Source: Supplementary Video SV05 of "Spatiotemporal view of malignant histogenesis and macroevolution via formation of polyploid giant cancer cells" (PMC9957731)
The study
The authors grow organoids from dissociated cells of patient-derived human high-grade serous carcinoma (line MDA-HGSC-2414) in Matrigel and use long-term time-lapse imaging to follow membranes and nuclei. Some organoids contain PGCCs, very large cells with increased DNA content, that hold membrane-wrapped cells inside them; the authors call these inner cells "fecundity cells".

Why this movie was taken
It follows one PGCC that contains multiple fecundity cells at the start. No drug treatment is mentioned. Four panels show the same field: top left, merge of LCK-GFP (cell membrane, grey) and H2B-mCherry (chromatin/nuclei, magenta); top right, LCK-GFP alone; bottom left, phase contrast; bottom right, H2B-mCherry colour-coded by intensity (blue low, white high; scale 0 to 65535). Label: Z-slice 9. The printed clock (h:min:s) runs from 0:00:00 to 85:00:00; the frame interval is not stated, but the frame count suggests about 15 min. Scale bar 25 µm. The object at upper left is not identified in the paper.

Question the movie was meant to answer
What happens over time to the membranes and nuclei of the cells inside this PGCC?

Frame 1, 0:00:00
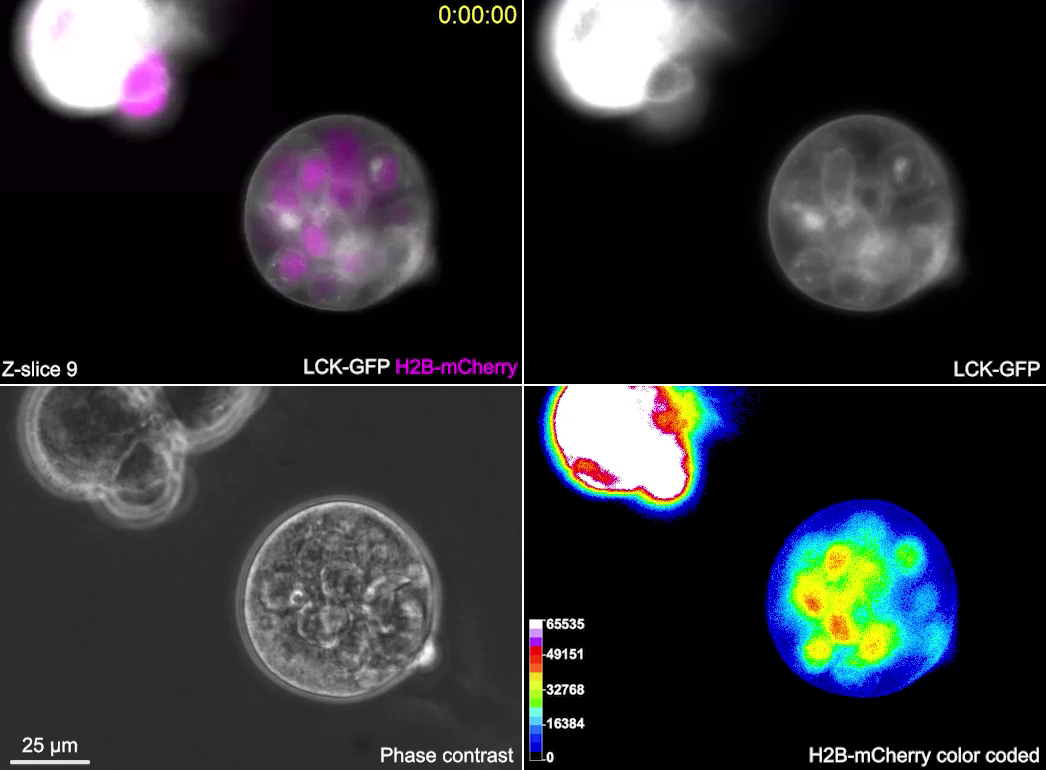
A polyploid giant cancer cell about 60 µm across holds many smaller cells inside a single smooth outer membrane. Ordinary carcinoma cells replicate their DNA and then divide it between two daughters. In other work, PGCCs arise when cells keep replicating without completing division, when they fuse, or when they engulf neighbours, and some later bud off smaller progeny. LCK-GFP is held in the plasma membrane by lipid anchors, so it can show whether each inner nucleus has its own membrane. H2B-mCherry is built into nucleosomes, so its brightness reflects histone reporter content and chromatin packing, and is only a rough guide to DNA content. The movie asks whether these enclosed fecundity cells persist, divide, fuse, escape or die.

At the start the giant cell looks intact, with a continuous LCK-GFP rim. Inside, roughly eight or more rounded nuclei differ in H2B signal, partly because some lie out of focus. LCK-GFP outlines several of them, most clearly an oval one in the upper half, which supports separate membrane-wrapped cells; for others the boundary is unresolved. No nucleus shows clear mitotic condensation or fragmentation. Brighter LCK-GFP patches between nuclei are probably stacked or internalised membrane. A small protrusion at the edge could be a bleb, a bud or an attached fragment.

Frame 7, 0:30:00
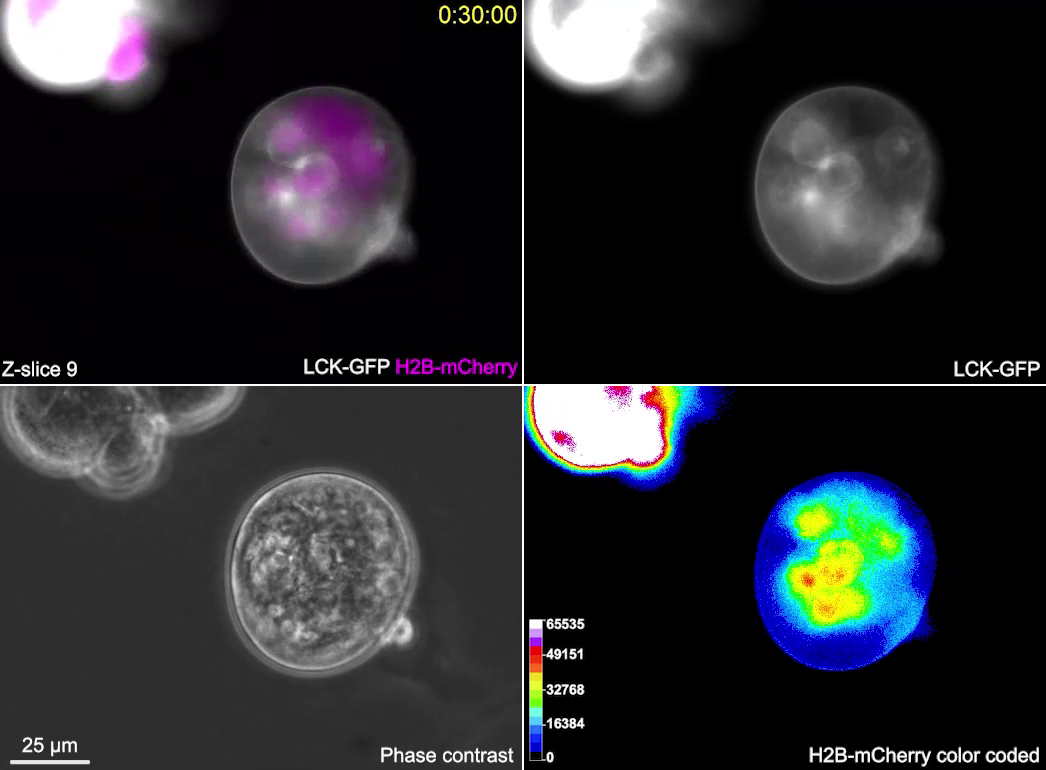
The fecundity cells are moving around inside the giant cell, so its interior is loose enough for them to shift past one another within half an hour. The nuclei in the lower part have left this plane, while the rest now gather in the centre and upper half. The edge protrusion has kept its place on the rim, which suggests that the contents moved relative to the outer membrane rather than the whole cell simply turning. The neighbouring object shifted along with the PGCC, so its displacement reads as gel or stage drift, not migration. Probably the inner cells lie in a fluid vacuole or soft cytoplasm, stirred by cortical contractions or their own motility; some could also just have moved out of focus.

LCK-GFP now rings a central nucleus clearly, further supporting a wrapped cell. The brightest nuclei keep about the same H2B signal as at the start, so nothing suggests that chromatin is being lost. No nucleus visibly divides or fragments, and the continuous outer rim gives no sign of release.

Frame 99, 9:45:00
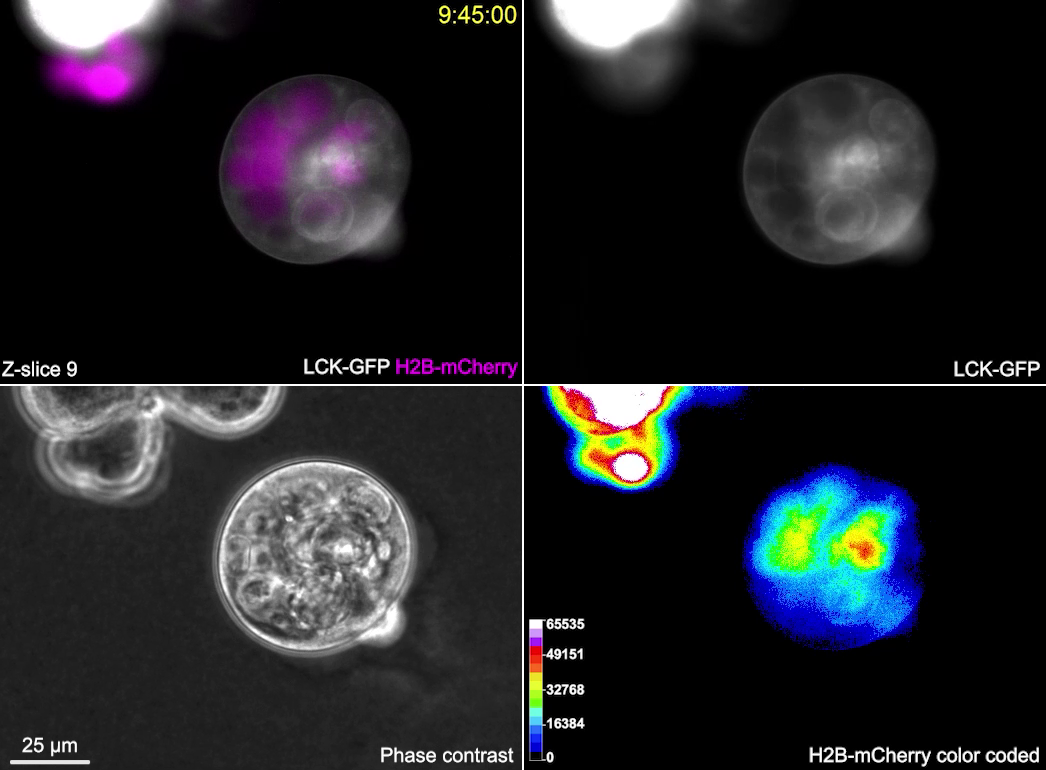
The fecundity cells keep reshuffling inside an intact giant cell, and a large fluid-like space opens around some of them. Between about 6:00 and 7:00 a curved wall in phase contrast encloses a space more than half the giant cell's width. Much of it is low in both LCK-GFP and H2B-mCherry, and at least one fecundity cell protrudes into it. It looks like a vacuole holding inner cells, which would explain how they slip past one another. By 7:30 to 8:00 the wall has broken up or left this plane.

Five or six separate H2B peaks at two hours gather into a central mass by five hours, then spread into two broad groups. This could be clustering, fusion or nuclei moving out of focus. A compact H2B peak near 6:30 to 7:00 briefly brightens, but with no visible chromosome separation it could be condensation or overlap rather than mitosis.

LCK-GFP also outlines rounder compartments, notably one about 17 µm wide near the protrusion and one about 14 µm wide farther along the same side of the rim. Each holds only dim H2B, as expected from a fecundity cell with its nucleus off this plane, or one losing chromatin. The giant cell stays about 60 µm wide with a continuous rim, and the protrusion has not pinched off.

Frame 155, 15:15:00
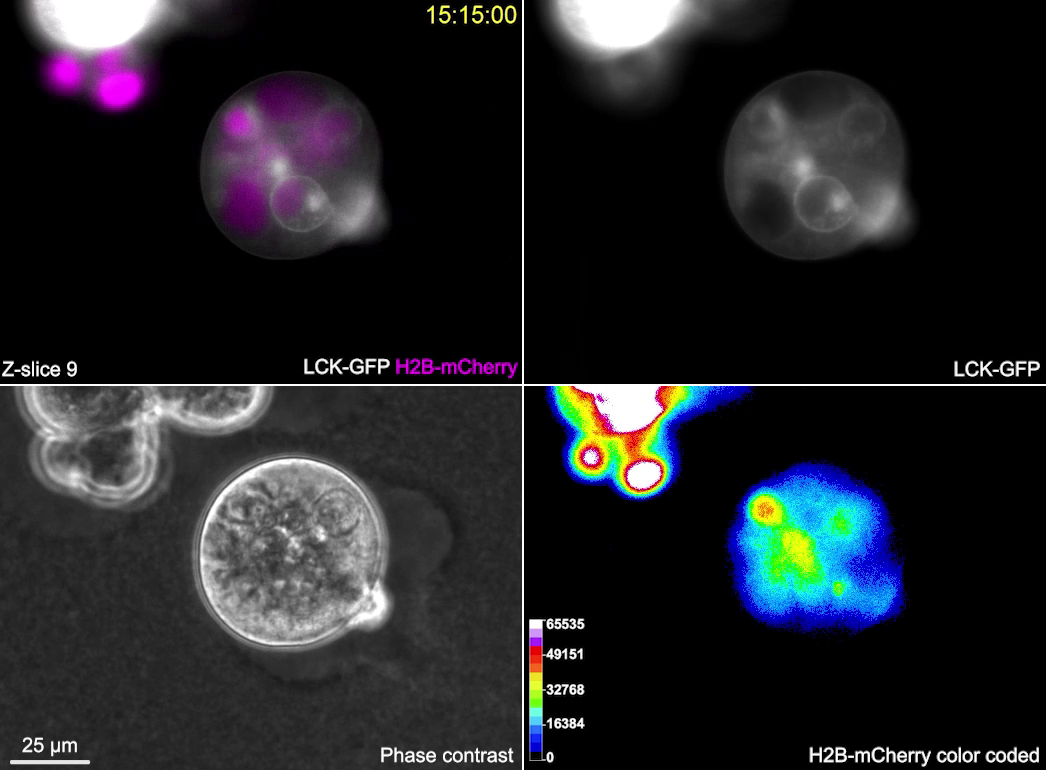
The fecundity cells keep circulating inside an intact giant cell, and several now show chromatin within their own membranes. Around 10:45 to 11:15 an LCK-GFP-ringed cell with a strong H2B-mCherry peak lies within a clear teardrop-shaped space in phase contrast, so it probably sits in a vacuole. At 14:15 a smaller ring beside the compartment near the protrusion encloses another strong peak, among the clearest wrapped nuclei so far. The compartment itself persists at about 17 µm, with a sharp rim and weak H2B; a wrapped cell is now more likely than an empty vacuole, though out-of-focus signal could contribute.

Not every compact H2B peak is a single nucleus, because several, including the central one, coincide with bright LCK-GFP spots and move with them. These spots may be perinuclear endosomes or Golgi over a nucleus, lysosomes digesting cell material, or channel spill-over.

Broad, LCK-poor areas with dim H2B could be the giant cell's own nuclei or vacuoles beneath blurred chromatin. The one on the side away from the protrusion matches a walled compartment in phase contrast at 10:45 and is then no brighter in H2B than its surroundings. The interior looks more granular by 15:15, through degradation or focus; no division or release is visible.

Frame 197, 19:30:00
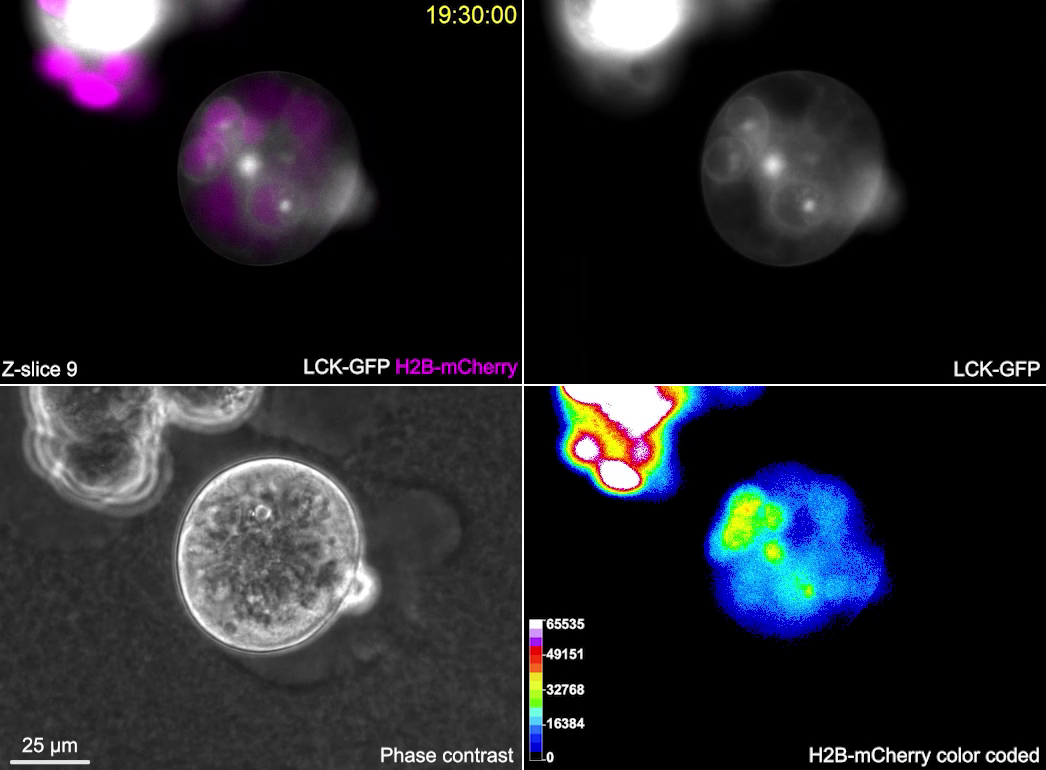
The fecundity cells stay separately wrapped, and one cluster on the side away from the protrusion is rearranging. A single compact H2B-mCherry peak there at 15:15 stretches into two lobes by 16:45. At 19:30 two LCK-GFP-ringed compartments lie side by side, each holding chromatin. One cell could have divided, but I see no metaphase plate or separating chromosomes, so a neighbour moving into focus is at least as likely. The drop in peak signal fits either reading.

The compartment beside the protrusion keeps its membrane, with H2B signal still on one side, which strengthens the wrapped-cell reading. Its bright LCK-GFP spot and the larger central one persist for hours, each matched by a small H2B peak, so they are probably endosomal or lysosomal bodies or spill-over rather than whole nuclei.

The broad LCK-poor region next to that compartment holds its place while smaller cells shift, as expected of the giant cell's own nucleus. Its H2B is only modestly above its surroundings, so a vacuole beneath blurred chromatin also fits. The outer membrane remains intact, with no release.

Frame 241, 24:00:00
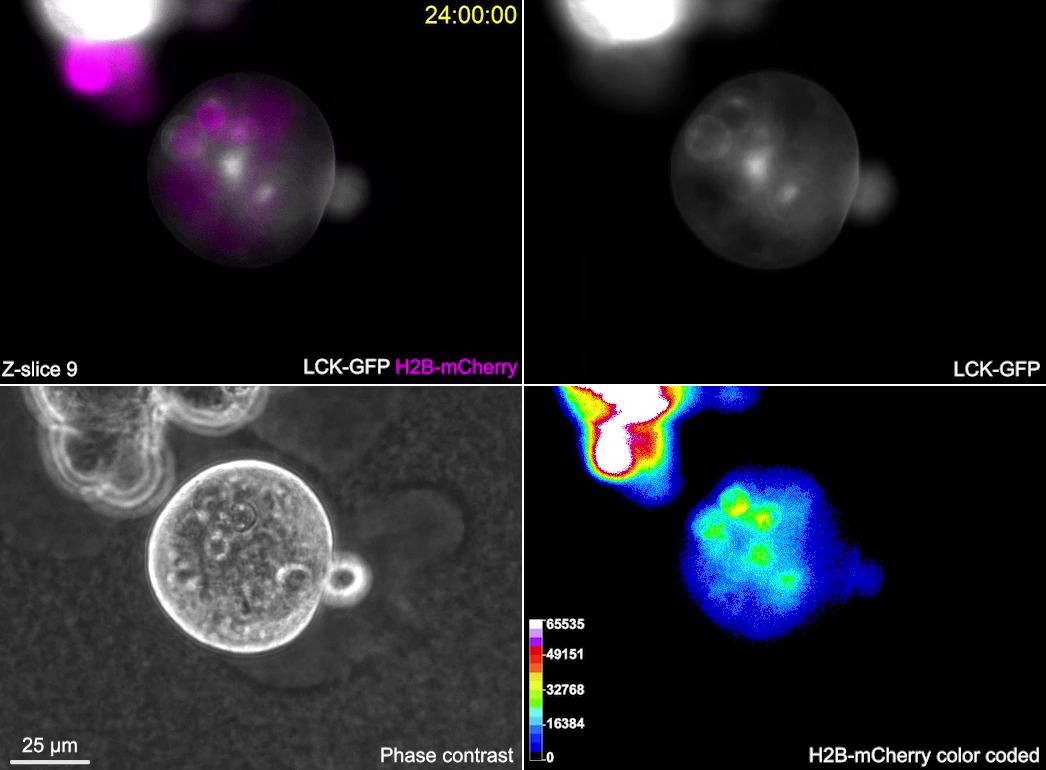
The fecundity cells are separating within the giant cell, and at least three chromatin-bearing bodies stay distinct for hours. The crowded H2B-mCherry cluster at 19:30 opens into three peaks by 21:00, and these persist to 24:00. Three unequal peaks could already be made out at 19:30, so separation and focus explain this without new division. At 24:00 LCK-GFP clearly rings one nucleus, with only a partial arc near another.

The compartment beside the protrusion loses its sharp outline between about 21:00 and 23:00, while its LCK-GFP spot stays. It may have left focus, or its membrane may be breaking down; one plane cannot tell. Rounded vesicles stand out in phase contrast, possibly vacuoles, but most do not match H2B peaks.

The protrusion rounds up and narrows at its base outside a continuous rim. Its faint H2B shows no distinct nucleus, favouring a bleb or fragment over release of a fecundity cell. The giant cell also shifts several micrometres toward its neighbour while nearby gel features stay put, so this is real relative movement, probably rolling or being pulled through gel.

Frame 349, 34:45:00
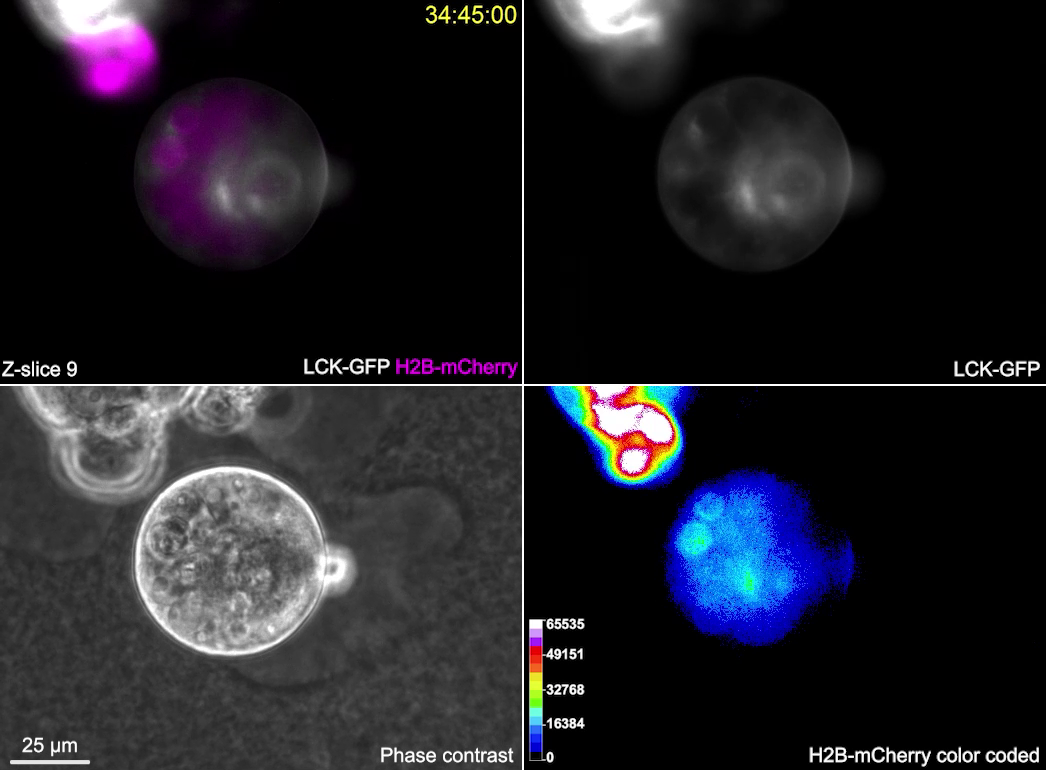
The clustered fecundity cells begin to fail one at a time. The innermost of the three loses H2B-mCherry quickly around 30:00 and is barely distinct by 34:45. The one nearest the rim on the neighbour's side follows between about 30:15 and 31:15, losing roughly a third in an hour. The third dims only by about a fifth. Such separate, rapid steps argue against bleaching or a general focus change, although both reporters also fade by about 20% across the whole cell. In phase contrast, a granular body still marks the innermost cell after its loss and looks slightly wider, so leaving this plane does not explain the drop well. The nuclei also become rounder and more even, as expected if chromatin loosens or the reporter leaks away. LCK-GFP fades around the first two, and the interior of one ring darkens after 31:00. I see no chromosome separation or fragmentation.

Beside the protrusion, nested LCK-GFP rings emerge around weak H2B. If this is the same compartment, its earlier loss of outline was probably focus rather than membrane breakdown. The neighbouring LCK-GFP spots now lie along its edge, probably as folded or internalised membrane.

The protrusion draws closer to the rim, through partial retraction or turning out of plane. The giant cell's outer membrane stays continuous, with no release.

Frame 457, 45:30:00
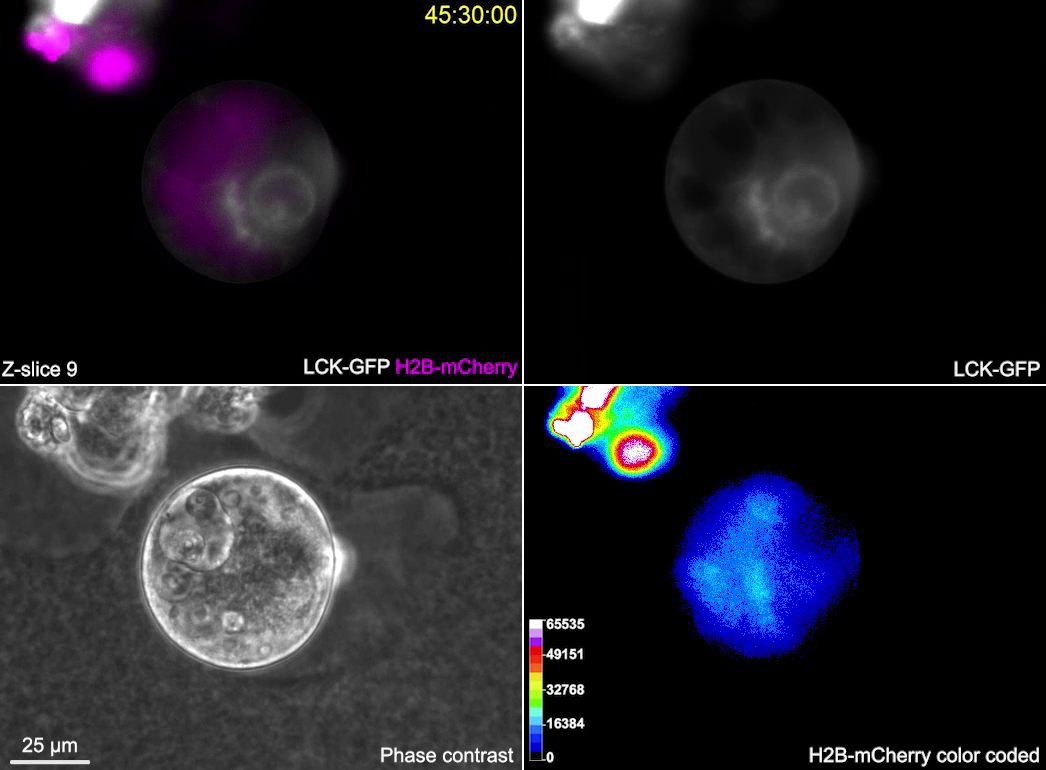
The clustered fecundity cells die and merge into one space inside the giant cell. In phase contrast, three granular bodies lie within a common clear, LCK-poor compartment by about 39:00. The innermost, already without distinct H2B, breaks down between 40:15 and 41:00. By 40:00 another nucleus's H2B-mCherry has hollowed into a patchy ring, as when chromatin collects at the nuclear edge; the last condenses into a few clumps by 43:45.

Both then lose H2B abruptly, the ring between 43:45 and 44:00 and the clumps between 44:45 and 45:00. Their bodies stay in place in phase contrast, the first turning dark and smooth as its chromatin vanishes, so focus does not explain the loss. Rupture with dispersal or rapid degradation of chromatin fits best. In other cell-in-cell structures, vacuole pH falls sharply as an inner cell dies [PMC7822940]; acidity is not reported here. No chromosome separation suggests division.

The ringed compartment beside the protrusion persists, about 19 µm wide, without a distinct H2B peak, so its membrane endures but its cell may not be alive. The giant cell widens by roughly 5%, mostly by 40:00, perhaps through fluid uptake, as the protrusion flattens into a broad cap, favouring a retracting bleb. Its rim stays continuous. In the neighbouring object, one cell shrinks and blebs from about 36:15, probably by apoptosis.

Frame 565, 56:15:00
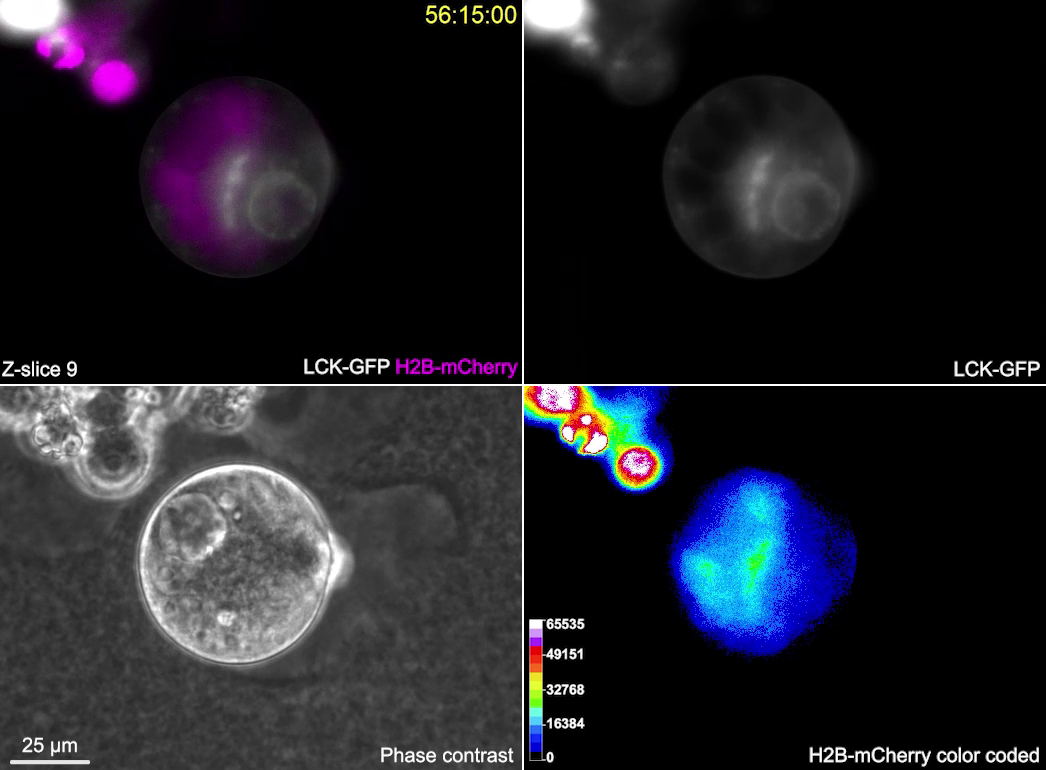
The giant cell is digesting the remains of its dead fecundity cells while the rest of its interior grows quiet. The last two bodies dissolve by about 47:00, leaving one shared space with scattered granules and no returning nucleus. In phase contrast this compartment rounds up and shrinks from about 25 to 22 µm across, as expected if contents are broken down and fluid is withdrawn.

Beside the protrusion, the nested LCK-GFP rings simplify to one clear ring around a dim interior. The inner membrane may have broken down or left this plane. The LCK-GFP spots along its edge align into a band, perhaps membrane folded or pressed against the compartment.

Both reporters, which had faded since the start, stop falling at about 47:00 to 49:00. H2B-mCherry then climbs by about 40%, most strongly along the band and more weakly elsewhere, and LCK-GFP rises slightly. Renewed expression or deeper material nearing this plane could explain both; spill-over or lysosomal signal may add to the band, and nothing here shows DNA replication. The outer rim stays intact, without division or release.

In the neighbouring object, the chromatin of the blebbing cell breaks into small bright clumps by about 53:15, probably apoptotic fragmentation, while an adjacent round nucleus stays whole.

